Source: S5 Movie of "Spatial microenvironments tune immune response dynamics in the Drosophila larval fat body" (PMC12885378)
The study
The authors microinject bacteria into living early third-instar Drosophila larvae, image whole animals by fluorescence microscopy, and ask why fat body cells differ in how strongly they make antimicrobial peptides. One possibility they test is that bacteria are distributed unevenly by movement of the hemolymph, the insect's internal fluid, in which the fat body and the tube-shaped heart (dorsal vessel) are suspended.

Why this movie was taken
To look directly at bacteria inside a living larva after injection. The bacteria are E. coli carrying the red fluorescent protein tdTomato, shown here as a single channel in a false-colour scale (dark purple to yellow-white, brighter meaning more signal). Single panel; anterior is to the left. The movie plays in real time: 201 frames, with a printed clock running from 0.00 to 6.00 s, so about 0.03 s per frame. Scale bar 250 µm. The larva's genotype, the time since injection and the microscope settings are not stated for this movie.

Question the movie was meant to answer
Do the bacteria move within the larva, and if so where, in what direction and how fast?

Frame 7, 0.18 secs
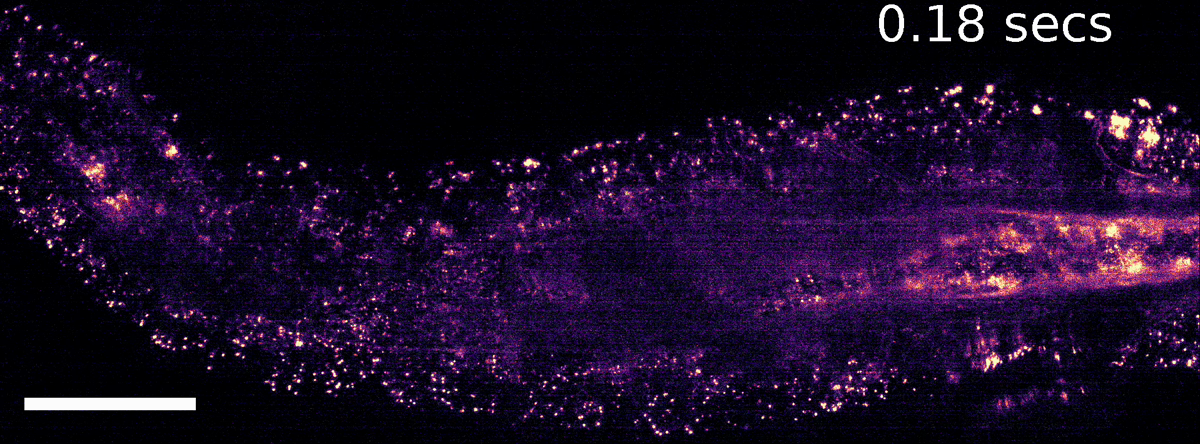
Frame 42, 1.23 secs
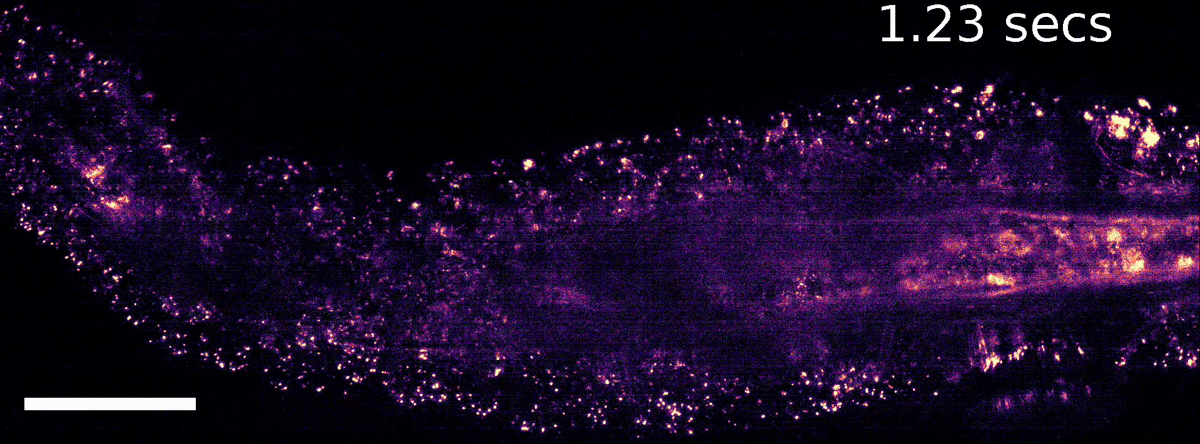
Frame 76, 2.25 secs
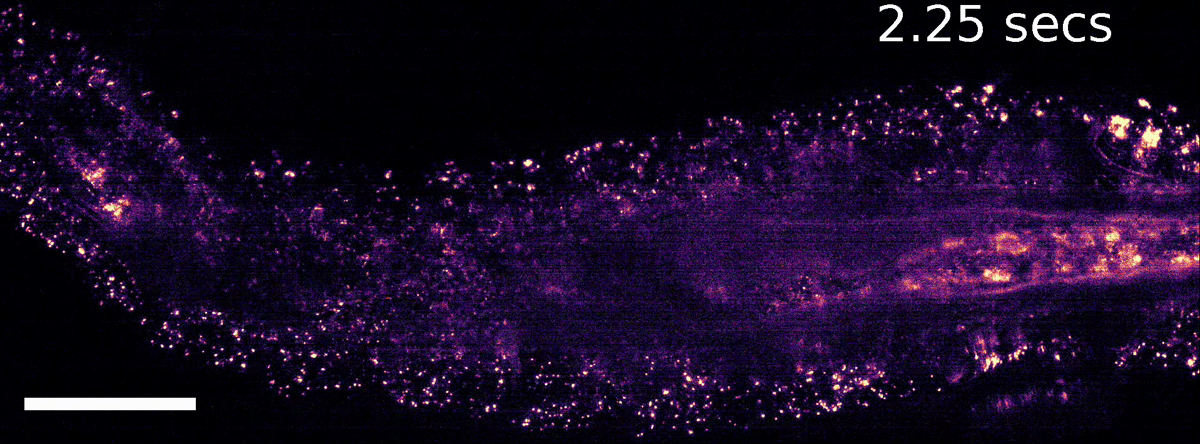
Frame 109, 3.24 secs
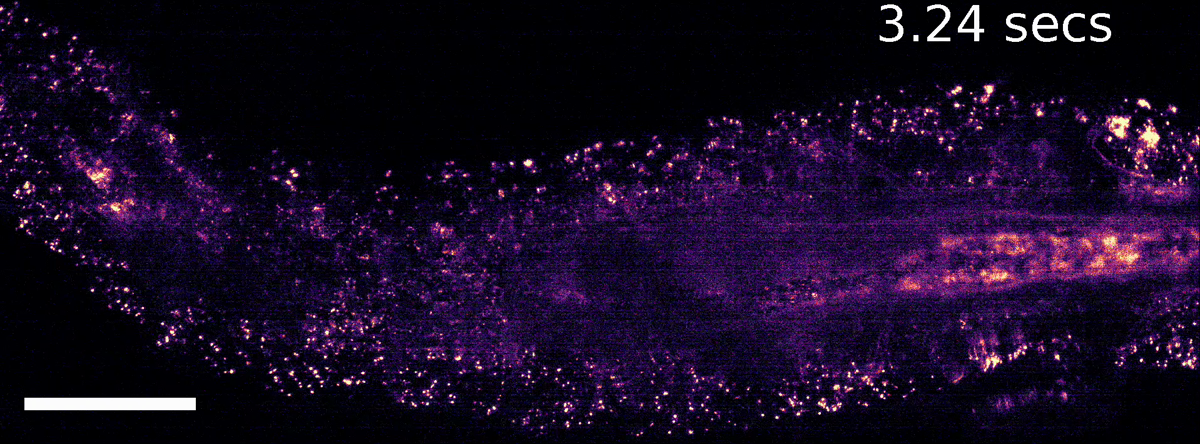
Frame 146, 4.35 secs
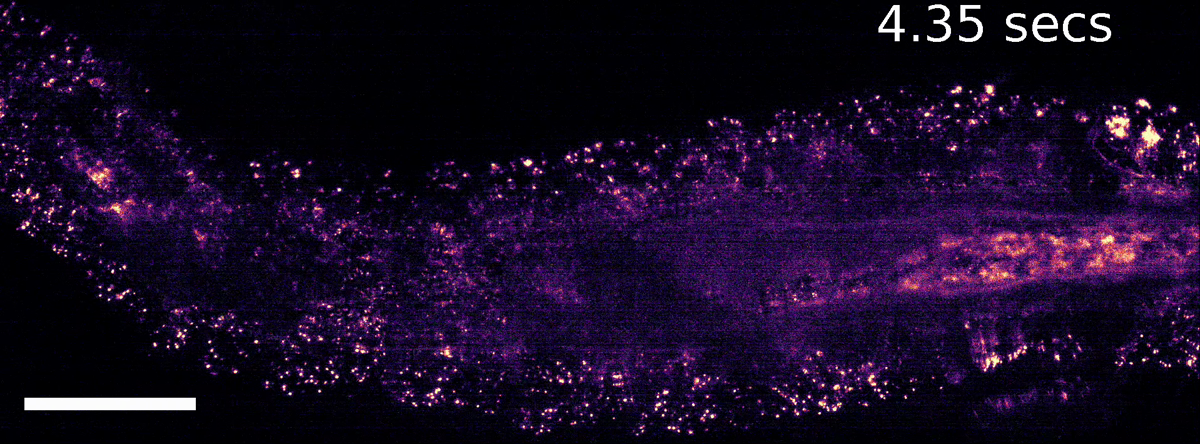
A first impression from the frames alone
The heart shifts inside a body wall that stays still. Seen: the heart-associated band moves sideways, mainly from one side, and the opposite side dims, while the two large flank masses and the thin arc around them hold position to about a micrometre. Inference: a roll of the whole posterior body is unlikely. The shift is more likely internal: tighter wall tone, pull from alary muscles, or the gut or fat body pressing on the heart. Such an internal shift could also be the mechanical trigger for the slower beat. The masses may lie at another depth, so they do not fully exclude a local tilt.

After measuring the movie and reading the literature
Heart narrows while nearby body wall barely moves
In one fly larva injected with bacteria, the fluorescent band around the rear heart drew inwards by up to about 20 micrometres at its lower edge and also partly from the upper side, while most nearby tissue moved 3 micrometres or less and the heartbeat slowed from about 7.3 to 5 beats per second; the cause was not visible.

The first reader claimed that the heart shifts sideways inside a body wall that stays put, and that the shift might slow the beat. Two limits come first: there is one event in one larva, and no depth information, so narrowing and movement out of the light sheet cannot be fully separated.

The still surroundings largely hold. Arc, flank structures and upper wall stay within 0.8 µm of frames 1-40, and the two masses make a reversing 1 µm excursion. Of 12 well-matched tiles outside the heart, 9 did not move and 3 moved 1.5-3.3 µm. Whole-body roll, stage drift or a spliced movie are poor explanations.

The motion is only partly a sideways shift. The lower border moves inwards by about 19 µm. Three of four lower patches move inwards, but so do two of four upper ones, by 12-15 µm; the other two upper patches stay put, and one lower patch moves slightly outwards. Two-sided narrowing is therefore shown only around x=1060-1130, and the net shift still favours the lower side. The tissue also slides forwards. A fine upper line stays in place and fades by 30-45%, and the band dims by 21%; the masses dim by 16% too, so dimming alone is weak evidence.

Movie S7 is a partial parallel. With heart myosin knocked down, its pericardial rows closed once (118 to 71 µm) and reopened once, beside tracheal lines that returned to place. Pericardial tissue can thus change width without a normal beat. But S7 follows obvious twitches, other parts of that larva moved 6-26 µm between states, and a weak rhythm remains. S4 and S8 show nothing comparable in the lines sampled.

I favour a passive local rearrangement (50%), with active narrowing (22%) and mainly a depth change (22%) as serious rivals. No driver is seen.

The beat slows from 7.28 to 5.0 Hz. The displacement step leads the interval step by 8.6 frames, 0.26 s (95% 6.5-11.1, model-dependent), whichever phase of the beat is used for the edge. Intervals were already creeping up beside the slow drift, so onset order is unresolved and the trigger is untested.

The passages and Fig 4 of the source paper that show this experiment do not report it; the supplementary EPS figures could not be opened. The nearest work opened already says that alary muscles set larval heart position and that organs move independently of the wall; mechanical stress is known to lengthen diastole in adult hearts. What remains new is one timed example. Volume imaging with beat timing in several larvae would decide.

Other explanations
1. Active narrowing of the heart tube with slower pacing (nerve or hormone): about 22%. For: inward motion on both sides at x=1060-1130, step close to the beat change. Against: forward motion, fixed fading line, lower-edge stroke not reduced (1.4 vs 1.7 px per beat). S7 speaks against it only weakly (see above).
2. Mainly a depth change or local tilt of the heart relative to the sheet: about 22%. For: fading, changed texture, upper line not moving, 2 of 4 upper patches not moving, no z data. Against: other patches followed in opposite directions by 4-15 µm, lowest step match 0.96.
3. Rigid roll of the whole posterior body: about 3%. Against: nearby tissue still; opposite motion of the two sides.
4. Stage drift, refocus, splice, bleaching: about 3%. Against: static tissue in place, no duplicate frames, mid-body brightness flat. For: masses also dim.
Trigger question, untested: displacement slows the beat, both share a cause, or coincidence; a 0.26 s lag in one event cannot decide.

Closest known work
Nearest, PMC10822924 (opened), alary-muscle review: larval heart position and lumen opening are constrained by alary muscles, which are extremely deformable; internal organs move asynchronously with the body wall in crawling. Same: internal shift relative to wall. Left as new: a timed, single narrowing in a nearly still larva, with a beat slowing beside it (n=1).
PMC9515499 (opened): hypotonic stress lengthens the diastolic interval in adult fly control hearts. Same: mechanics affects the beat. Differs: adult, imposed stress, stretch.
PMC12594744 (opened): infection lowers heart rate in adult mosquitoes at 24 h through hemocytes; far slower.
PMC7189670 (opened): larval movement and heart-rate recording; no such coupling in the passages read.
PMC2944847 (abstract only): abdominal contraction and hemolymph flow in adult mosquitoes.

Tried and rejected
Beat-wave direction from lower-edge phase: too noisy (late r=0.35), so reversal or pacemaker change is untested. Half-maximum upper edge: smooth inward change 210->214 px at x=1040, 213->225 at x=1080; jumps between structures at x=960, 1000, 1120 and 1160, so not used as the main measure. Box registration of the heart partly locks on the fixed line; it still favours the lower side. Tile matching inside the heart gave false matches (x=1020). S7 rate against row separation: 5.82 frames (narrow) and 5.76 (wide), no useful difference.

